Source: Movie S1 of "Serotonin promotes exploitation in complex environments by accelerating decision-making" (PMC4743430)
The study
The authors film the nematode Caenorhabditis elegans moving freely on agar plates and test what the neurotransmitter serotonin does in the worms' response to newly found bacterial food.

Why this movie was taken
It is an example of the large-lawn assay, comparing two genotypes side by side. Left panel: wild type. Right panel: tph-1(mg280) mutants, which cannot make serotonin because they lack the enzyme tryptophan hydroxylase. In this assay adult worms are normally kept off food for 1-2 h, then 8-10 are placed in droplets of buffer on the empty side of a 35 mm plate and crawl once the droplets are absorbed. The large oblong outlined area in each panel is the lawn of OP50 bacteria; the small thin bright shapes are worms. Greyscale stereomicroscope images, no fluorescent marker. The clock at top centre appears to be min:s and runs from 00:00 to about 28:15; playback is 50x real time. No scale bar.

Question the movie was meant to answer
How do worms of each genotype move before, at and after meeting the edge of the lawn, and does this differ between the two?

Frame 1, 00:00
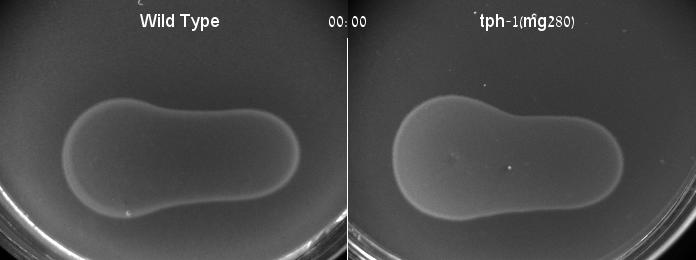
Each panel holds a foraging decision: adult worms, kept off food for 1-2 h if the usual protocol was followed, are free to find a lawn of OP50. A worm crawls by passing dorsoventral bends along its body-wall muscle under motor-neuron control, and sensory neurons adjust speed and turning. In earlier work, dopamine neurons that feel the bacteria slow worms on food, and serotonin slows food-deprived worms further. Serotonergic sources include NSM in the pharynx, thought to report ingestion, ADF in the head, and HSN near the vulva. Without tryptophan hydroxylase, tph-1 mutants can still sense and eat bacteria but lack the serotonin signal, so the comparison asks whether slowing at or after the edge depends on it.

Both lawns are still almost free of worms. Their rims are brighter, probably because bacteria are thicker there, so an arriving worm may meet dense food first. One wild-type worm is probably at the far top of its plate. The compact spots at the lower wild-type margin and inside the mutant lawn could be worms or debris; only movement will tell. Most animals are presumably still outside the view or in their droplets, and one frame cannot give speed.

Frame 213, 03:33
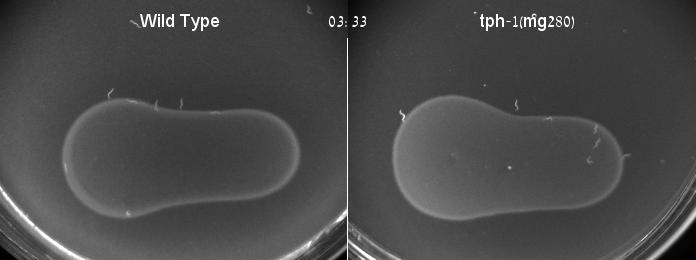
Both genotypes cross bare agar quickly, about a body length every 7-10 s, so loss of serotonin has not obviously impaired crawling; they part as they reach bacteria. The first two wild-type arrivals keep their pace until they touch the upper margin near 01:39 and 01:48, then within about 20 s fall to a small fraction of it and swing to lie along or beside the thick rim. Three later ones lose roughly a sixth to a third of their pace over the last body lengths of bare agar, so some slowing may begin before contact. Another stops at the left rim after 02:54. By 03:33 six have their front at the rim and none is clearly in the interior.

The tph-1 worms instead run through. The first crosses the rim near 01:30, before any wild-type worm touches food, and the second near 01:55. Each keeps about half its bare-agar pace for another 30-40 s inside before creeping, the first ending near the upper margin. Two more cross by 03:33. Mutants therefore still seem to sense food and slow, but later and more gradually, which fits serotonin speeding the response. Other work, in well-fed worms, links slowing at entry to serotonin and the slower decline over minutes to dopamine (PMC13401234).

The compact spots at the lower wild-type margin and in the mutant lawn have stayed put and are probably debris.

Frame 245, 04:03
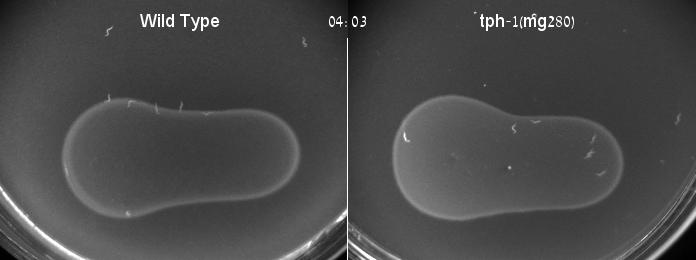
The slowing circuit is engaging in both genotypes, but the mutants carry themselves into the food first. Three tph-1 worms cross the rim in these 30 s, at separate places. Each crosses at close to its bare-agar pace, falls to about a third to a half of it over the next 10-20 s, and is still creeping inward at 04:03. The mutants already inside also drift on slowly. Food sensing therefore still brakes the motor circuit without serotonin, but the brake comes on gradually. Dopamine, released when mechanosensory neurons feel the bacteria, could supply the slow part; in other work, on well-fed worms, its loss spares the first slowdown and shows only minutes after entry (PMC13401234).

The six wild-type worms at the edge, five along the upper margin and one on the left, barely advance. Several still straddle the rim, so contact by the front of the body is probably enough to hold them there. Two others are still travelling over bare agar, so wild-type muscle and motor circuits are working and the arrest is tied to food. This fits serotonin, perhaps from NSM as the first bacteria are swallowed, making the stop faster. The two rims look similarly bright against the agar, so a thicker wild-type rim is not an obvious alternative, though brightness is only a rough guide to thickness.

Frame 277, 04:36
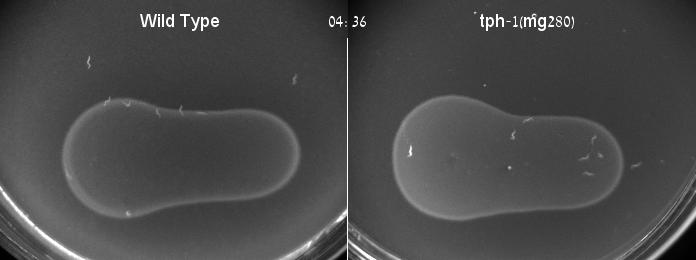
Food has put both genotypes into a low-speed state, but the tph-1 brake still looks weaker. No worm visibly enters or leaves a lawn, so this interval compares animals already on food. The six wild-type worms at the edge mostly shift less than about half a body length, largely by changing posture, so they are not paralysed. Most mutants creep further. The one near the far-left margin advances about a body length inward, more slowly in the second half, and two that lay together at the right end separate. One mutant stays beside the upper rim, so holding near the edge is not exclusive to wild type.

Serotonin-independent food signals, perhaps dopamine, probably slow the mutants, while serotonin would deepen the arrest. Mutants that entered recently may simply still be settling.

On bare agar, the two wild-type worms are already losing pace while still about four body lengths from the rim, one by about a quarter and the other by about half. One mutant, nearing its own rim, covers more ground than either and does not slow. Early wild-type slowing could reflect food odour acting through head sensory neurons. In other work slowing appears only within about a body length of a small patch (PMC12422737), and with so few animals this could be individual variation.

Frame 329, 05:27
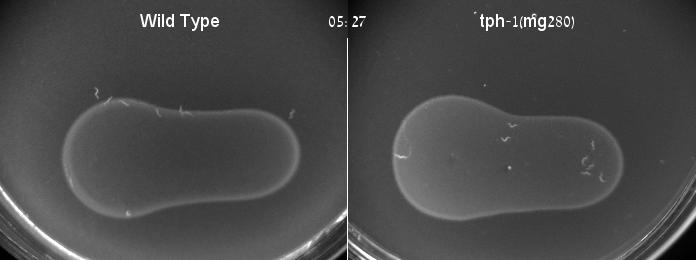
One arrival on each plate shows the two brakes engaging at different places. The tph-1 worm from bare agar crosses the right-hand rim near 04:45 without stopping, falls to about a third of its approach speed over some 15 s, and by about 05:10 is creeping roughly one to one and a half body lengths inside. The wild-type newcomer at the upper left slows slightly on its approach, then drops to a crawl around 05:12 with its front at or just short of the rim, gains no more ground and may back up slightly. The other wild-type worm is still off food, yet it has been decelerating all the way in and now moves at about half its earlier pace.

For wild-type worms the brake can therefore begin before the visible edge, which swallowed food alone would not explain. Odour or a thin film of bacteria could reach head sensory neurons first; the study describes the serotonergic neuron ADF as active before the edge and NSM on reaching it, so both could contribute, though neither is reported here.

Neither genotype is immobile on food. A wild-type worm slides more than a body length along the rim to a neighbour, and the mutant beside its upper rim does much the same. The far-left mutant turns and creeps back to the rim, so mutants are not simply driven inward. In this interval wild-type worms on food still shift less than the mutants.

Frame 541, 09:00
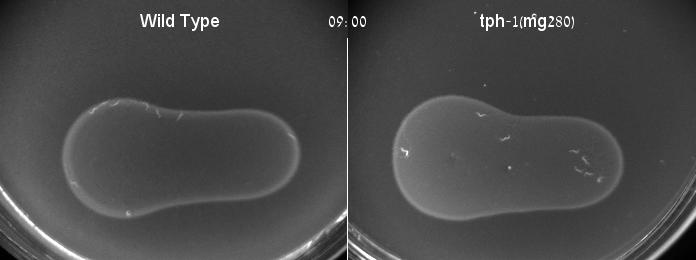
The last wild-type searchers switch from travelling to staying as they meet the rim. The one at the right end slows there and creeps about two body lengths over 3.5 min, ending along the edge. The upper-left newcomer lingers with its front at or just outside the visible rim, then draws its body in over roughly 06:00-07:15. Slowing this early may reflect food odour or a thin bacterial film as well as swallowed food, with serotonin probably reinforcing the stop. No wild-type worm is clearly inside the lawn, but arrest at the edge is not absolute: one slides about three body lengths along the upper rim, past a neighbour.

All visible mutants stay on food, and their brake deepens with time. The one by the upper margin travels about three body lengths, mostly before 07:15, then slows; its neighbour moves back and forth locally, and the right-hand group drifts inward. This supports serotonin speeding the transition, since mutants reach a similar low-speed state without it. Their residual movement is only modestly greater.

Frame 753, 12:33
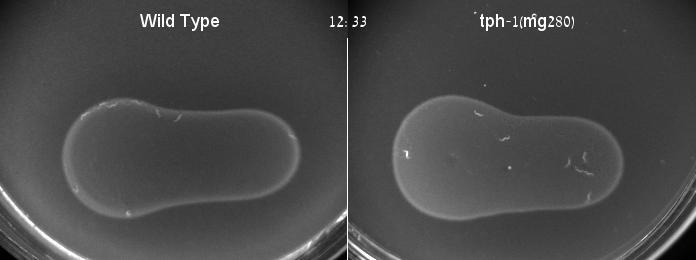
Both genotypes now look mostly settled into dwelling, a low-speed state in which worms feed with little net travel. Five of the eight mutants shift well under a body length over 3.5 min, mainly changing posture, as does the far-left one at the rim. This strengthens the earlier reading that serotonin hastens the stop but is not needed to reach a similar state.

One right-hand mutant is the exception. It uncurls toward the rim by 10:12, lingers there, turns back by about 11:21 and moves roughly two body lengths to the lower margin, staying on food. Edge sensing, probably of falling food or odour, may prompt such turns without serotonin. Another mutant bends back and forth and shifts about a body length. In other work serotonin lengthens dwelling, so these bouts could reflect its loss, but two animals cannot show that.

Wild-type worms also creep: the leftmost on the upper rim slides about a body length along it. All still hold to the edge, so the lasting difference is mainly where each genotype stopped.

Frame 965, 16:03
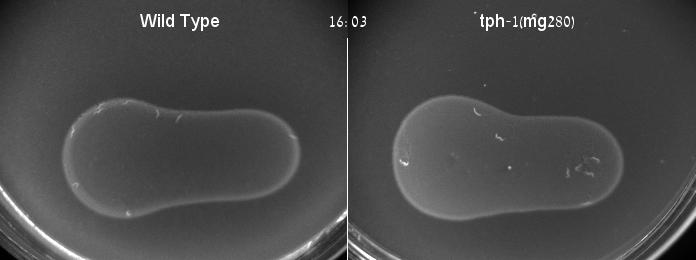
Both genotypes remain in a dwelling-like state, and locomotion is now similarly low with or without serotonin. No animal visibly leaves food over these 3.5 min. Most mutants rebend and creep by no more than about a body length. The far-left one shifts along the inside of the rim, then folds sideways by 15:30. The mutant that had travelled to the lower margin settles along that edge by 14:54 and stays, so edge sensing can probably hold or turn a worm without serotonin.

Faint tracks have built up around the right-hand mutants and the far-left one, probably bacteria displaced by repeated local movement, as expected of slow grazing. Feeding itself cannot be seen at this scale.

Wild-type worms are not fully arrested either: the leftmost on the upper rim slides more than a body length along it and its neighbour also creeps, while others barely shift. This strengthens the view that serotonin mainly speeds the initial stop. Subtler differences in speed would need measured tracks.

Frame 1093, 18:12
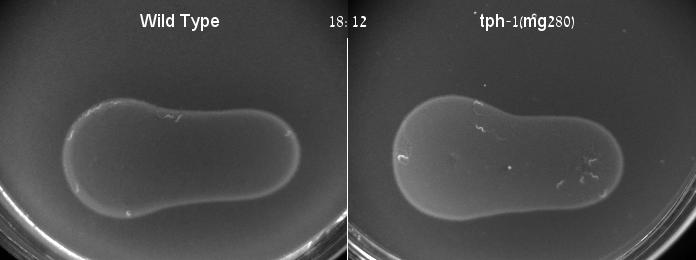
Dwelling is being interrupted by short local travel bouts, most visibly in tph-1 mutants, although food still holds both genotypes. The interior mutant near the upper margin creeps about two body lengths toward it, mostly between 16:24 and 17:30, leaving a faint track that is probably displaced bacteria. The mutant at the lower margin bends inward by 16:48, then returns to the edge farther along by 17:51. One possibility is that motor drive rises briefly and edge cues then turn the worm back, without serotonin. Two of the right-hand group creep roughly a body length, while the far-left mutant mainly refolds at the rim.

Wild-type worms mostly change posture. One slides nearly a body length along the upper rim to its neighbour, and the right-end worm edges just inside the rim.

This tempers my earlier view that late locomotion was equally low: serotonin may also stabilise dwelling, as other work suggests. A few mutants account for most of the difference, so that remains tentative.

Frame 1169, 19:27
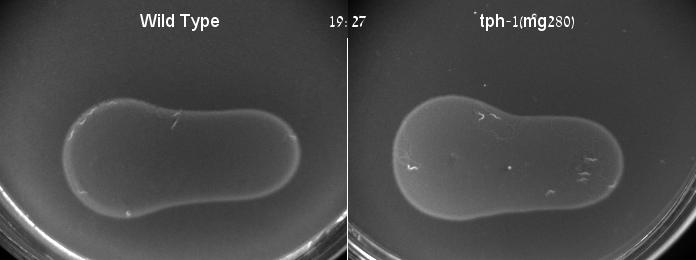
Short travel bouts continue to break up dwelling, now in more of the tph-1 mutants. The far-left mutant unfolds by 18:24 and creeps about a body length inward from its grazed patch, mostly before 19:03, then bends and edges partly back. The worm that had held beside the upper rim also leaves it, sliding one to two body lengths just inside the margin past its neighbour, though their near contact makes identity slightly uncertain. Another mutant drifts toward the lower margin, while the right-hand group mostly rebends.

Wild-type worms make shorter excursions. The right-end one turns just inside the rim by about 18:36, then is back at the edge by 19:15. At the upper rim, two worms close up and one swings its body inward. Such turns probably reflect edge sensing that works in both genotypes.

The far-left mutant's bout weakens the idea that it was held at the edge. The pattern modestly supports serotonin stabilising dwelling, but all of these movements remain far slower than bare-agar crawling, so serotonin-independent food signals still hold the mutants.

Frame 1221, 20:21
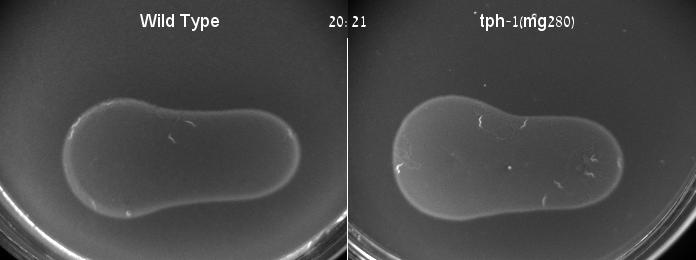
Dwelling is now giving way to local travel in both genotypes, and the wild type's confinement to the edge has broken. By 19:45 one of the two wild-type worms that had closed up at the upper rim lies wholly inside the lawn, then creeps to about two body lengths from the edge. It is the first clear wild-type interior entry, and its neighbour also draws just inside the rim. Another wild-type worm slides a body length or more along the lower-left edge. Intact serotonin therefore does not bar worms from the interior, though it may help postpone entry; fading hunger or local food depletion could have released them, though neither can be seen here.

More mutants travel. One leaves the right-hand group and covers about two body lengths, mostly by 20:03, while another slides up the right rim. The upper-margin traveller continues for two or more body lengths before bending back toward the edge by 20:21. The far-left mutant returns to the rim by 20:03.

This still fits serotonin stabilising dwelling, but the wild-type excursions narrow the contrast. Food holds every visible animal on the lawn.

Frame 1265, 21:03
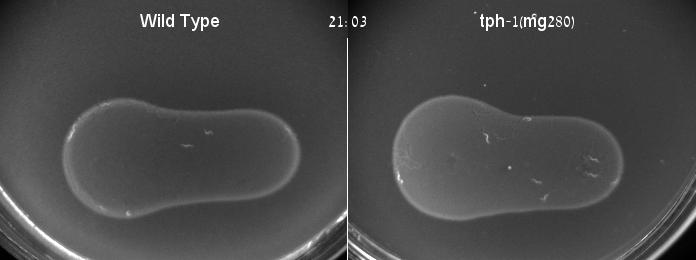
Serotonin-competent worms are now grazing inward much as the mutants do. Both wild-type worms that left the upper rim creep on at a similar pace, each gaining about one and a half body lengths over 42 s, so the second is now clearly inside as well. With one of the two already in, this looks less like a single stray and more like waning edge-holding, perhaps as hunger fades or rim food is depleted. The other wild-type worms stay at the edge, one apparently sliding along the lower-left rim.

Mutant bouts are brief and often change direction. The worm that left the right-hand group covers about two body lengths, mostly by 20:48, then nearly stops. The upper-margin traveller reaches the rim and lies along it by 20:42, while its neighbour retreats inward. The right-rim worm slides back down the edge, and the right-hand pair mainly rebends.

Travelling worms now show similar speeds in both genotypes. If serotonin stabilises dwelling, it probably affects how often bouts start more than how fast they run, though counts are small. No worm leaves food.

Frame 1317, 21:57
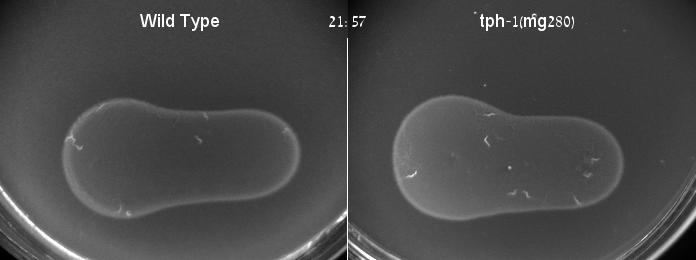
Dwelling is now interrupted about as often in both genotypes, although the longest trips belong to two tph-1 mutants. The mutant from the right rim cuts across a corner of the lawn to the lower margin by 21:48, and the upper-rim mutant slides along its edge; each covers about three body lengths in 54 s. The two lower mutants drift one and a half to two body lengths, and the far-left one unfolds by 21:30 and creeps in. The upper interior mutant and the right-hand pair mainly rebend.

One wild-type interior worm returns to the upper rim by 21:39 and stays there, so its edge preference had not simply faded as I suggested. The other gains about a body length, then nearly stops. Meanwhile wild-type worms at the left, right and lower-left edges swing inward, the left one furthest.

Serotonin may shorten individual bouts, perhaps by restoring dwelling as a worm feeds, but only two mutants suggest it. It does not seem to make bouts rarer now: on both plates worms are moving for about two fifths of the time, and typical displacements match.

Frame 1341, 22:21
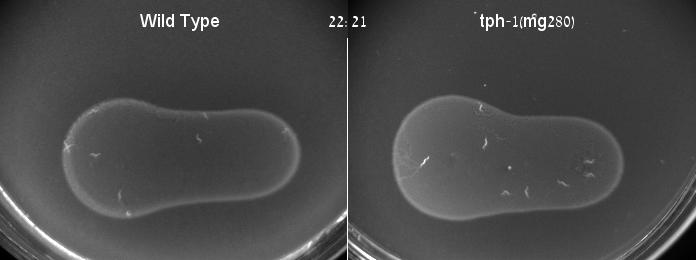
Travel bouts now look alike in the two genotypes, which weakens my suggestion that serotonin shortens them. The wild-type worm at the left edge extends its excursion by about one and a half body lengths in 24 s, faster before 22:09, and is now clearly inside. A lower-edge worm also draws inward by about a body length. The interior wild-type worm and those at the upper and right rims barely advance, so only some animals have left dwelling.

The mutant at the lower-right margin turns back inward after 22:03 and covers nearly two body lengths. The far-left one gains about one and a half, partly in a late burst after 22:15, leaving a furrow-like track to the rim, probably of displaced bacteria. The upper-rim mutant swings to face the edge, and the others mainly rebend or creep.

Movers on both plates thus run at similar speeds, roughly a third of the bare-agar pace, so circuits that drive roaming-like travel probably work without serotonin. Mutants are not moving more often than wild type either, so if serotonin affects when bouts begin, this interval does not show it. No worm leaves food.

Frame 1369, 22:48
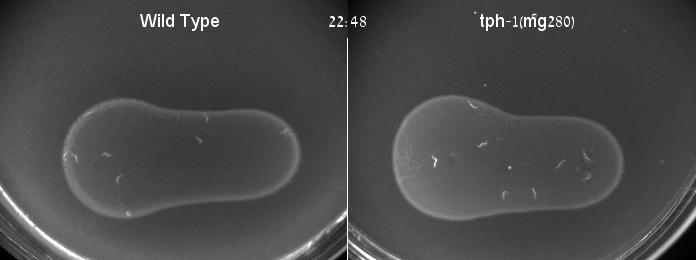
Dwelling is now broken by short advances about as often in both genotypes, which further weakens my idea that serotonin makes travel bouts rarer this late. The left wild-type interior worm gains nearly a body length by about 22:30, then stops. The lower one advances about one and a half, mostly at 22:33-22:42, then curls, leaving a faint track back to the rim. Another separates from the left edge and lies just inside by 22:48. Wild-type worms are thus still spreading inward, although others hold the rim.

Several mutants turn sharply. The upper-rim worm reaches the edge, draws back by 22:30, then reorients and slides along the margin, as expected if edge sensing triggers a reversal and turn without serotonin. The far-left mutant also bends sharply, well inside, so local cues or spontaneous turning circuits may act too. The one from the lower right travels about one and a half body lengths, with a mid-course pause; others mainly rebend. No worm leaves food.

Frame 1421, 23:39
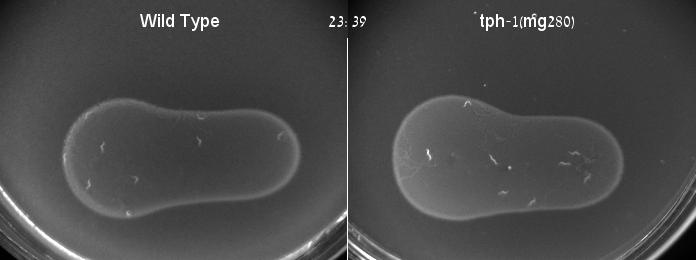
Food still holds every visible worm, but both genotypes now turn and make local bouts of travel with similar reach, further weakening the case for serotonin making late bouts rarer or shorter. The wild-type worm that had just left the left edge travels fairly steadily for about two body lengths, staying inside and roughly following the rim. The lower interior worm gains about one and a half after 22:57, while the one above it draws back until about 23:06 and then reorients. Others hold position, and one swings to lie along the upper rim.

Among the mutants, the upper interior worm bends tightly around 22:57, then heads toward the lawn's centre for nearly two body lengths, so its turning and forward-crawling circuits both work without serotonin. The upper-rim mutant folds sharply at the edge by 23:24, again consistent with edge sensing. A lower mutant creeps to the margin, one of the right-hand group moves about a body length inward, and the far-left worm mainly rebends. The clear genotype difference therefore remains the initial stop.

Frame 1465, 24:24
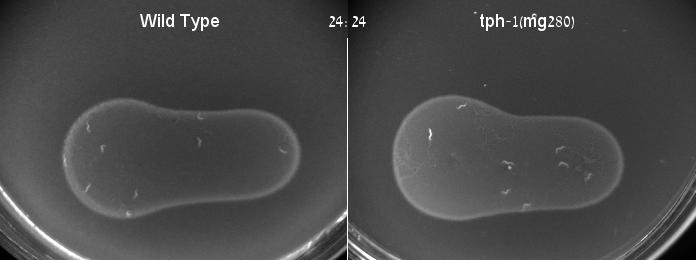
Dwelling and short travel bouts still alternate in both genotypes, so this interval adds no clear late serotonin effect. In the wild type, the upper-left rim worm swings inward and draws about a body length into the lawn, mostly after 24:03. The lower interior worm creeps about as far back toward the lower margin, and the right-end worm moves in an arc along the rim. The worm that had been following the left rim shifts briefly, then stops, while the others mainly hold position.

The far-left tph-1 mutant creeps toward the upper margin, bends sharply near 23:54, straightens by 24:03 and carries on, about one and a half body lengths in all. Forward drive therefore resumes after an interruption without serotonin, probably through shifting balance among the command interneurons. The central mutant and one of the right-hand group each gain about a body length. The upper-rim mutant unfolds but stays near the edge, and the lower one settles along the margin by 24:09 before bending inward.

Mutant trips are at most slightly longer, and no worm leaves food.

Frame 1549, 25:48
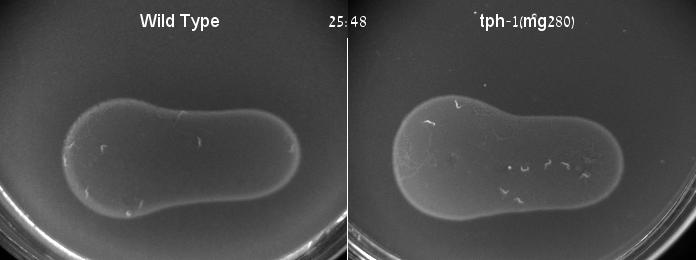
Wild-type worms are drifting back to the rim, so an attraction to the edge still shapes their short travel bouts. The upper-left interior worm creeps about two body lengths to the left edge, fairly steadily. The right-end worm reaches the rim by 24:39 and stays, the lower interior worm returns about a body length toward the lower margin, and another slides along the upper rim for nearly two. Two interior worms barely shift. These returns temper my earlier view that wild-type worms were spreading inward; thicker rim bacteria could be drawing them, though that is a guess.

The tph-1 bouts are about as long but mostly stay interior. The central mutant and one right-hand worm each gain about one and a half body lengths, and the lower-margin worm moves inward by 24:51, then holds. The far-left mutant halts, folds sharply near 25:06 and heads back, so its turning circuit works without serotonin.

Serotonin might favour edge-holding, but differing entry sites and lawns explain this equally well. No worm leaves food.

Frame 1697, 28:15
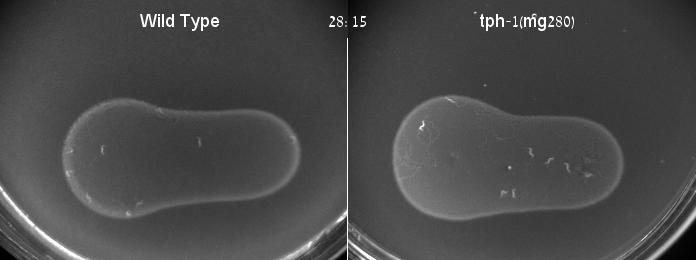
Food still holds every visible worm on its lawn, and both genotypes end the movie mostly dwelling, with occasional slow travel. The far-left tph-1 mutant makes the longest bout: it curves through an almost closed loop of roughly four body lengths, fastest between 26:36 and 27:51, and leaves a ring-like track, probably of displaced bacteria. A persistent dorsal or ventral bias in its body bends would steer it this way, so sustained forward drive does not require serotonin. The central mutant gains about one and a half body lengths by 27:27, then mainly rebends. The upper-rim mutant holds until 27:51, then lies along the edge, which weakens my idea that serotonin favours edge-holding.

In the wild type, one worm slides about two body lengths along the upper rim and another about one down the left edge, while both central worms barely move.

One looping mutant only slightly revives the case for serotonin shortening late bouts, since overall movement has fallen equally on both plates. The clearest contrast remains around food contact: wild-type worms stopped at the rim, several already slowing as they neared it, while mutants kept their pace across the rim and slowed over the next minute inside. That is consistent with serotonin reinforcing a slower, serotonin-independent brake.

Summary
Foraging worms crawl by dorsoventral body bends, and food cues lower that motor drive. Other work, in well-fed worms, links slowing at food entry to serotonin and the slower decline over minutes to dopamine (PMC13401234). In this movie both genotypes crossed bare agar at about a body length every 7-10 s. Wild-type worms touched the rim from 01:39 and stopped there within about 20 s; most of the later arrivals had begun to slow before contact. The tph-1 mutants crossed the rim at bare-agar pace (from 01:30, most between 03:12 and 04:48), fell to about a third to a half of it in the next 10-20 s, and took roughly a minute to reach a creep inside. By 09:00 wild-type worms lined the edge while most mutants lay inside, and both then mostly dwelled until about 16:03. Short travel bouts followed, more often in mutants until about 20:00, then equally in both. Wild-type worms entered the interior from 19:45, and some later returned to the rim. Bouts waned on both plates after about 24:00. No worm was seen leaving food. A serotonin-independent brake therefore works, and serotonin probably makes it earlier and faster.

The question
Largely answered for this pair of plates. Before contact, baseline speed is similar. Over the last one to four body lengths, however, several wild-type worms slow, whereas mutants that could be followed keep at least about 85% of their speed. At the edge the difference is clear: wild-type worms stop with the front of the body at the rim, while mutants run through and decelerate gradually inside (01:30-05:27). During 04:00-06:00 a mutant on food typically moved about twice as far in 30 s as a wild-type worm. Afterwards both reach a similar low speed. Mutants travelled more again at about 16:00-20:00, but not from then on. The movie supports serotonin hastening slowing at food entry. It is one plate per genotype with eight worms each, and cannot identify the neurons or whether serotonin acts acutely.

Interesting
1. Some wild-type worms slow while still on bare agar, up to about four body lengths out (04:03-05:27); the first two arrivals did not. Other work finds slowing only within a body length of a small patch (PMC12422737). Odour sensed in the head could explain it, and the study describes ADF as active before the edge. Confidence is moderate. Test: track many approaches in worms lacking serotonin only in ADF or only in NSM.

2. Travel bouts rise and fall on both plates, from about 16:00 in mutants and about 18:00 in wild type, peaking near 20:00-24:00; wild-type entry into the interior belongs to this wave. Fading hunger or rim depletion may release worms, and earlier release without serotonin would fit reports that tph-1 mutants dwell less (PMC8660023). The wave is clear, the cause and the two-minute lead are not. Test: vary prior fasting and repeat on matched lawns.

3. Worms of both genotypes return to or turn at the rim, and some wild-type worms move back from the interior (24:24-28:15). Edge sensing or thicker bacteria may guide them without serotonin; in other work, variation in the receptor gene npr-1 decides whether worms disperse or gather at lawn edges (PMC3937155). Confidence is moderate. Test: track turns on lawns without thick rims, in oxygen- or odour-sensing mutants and at altered oxygen levels.

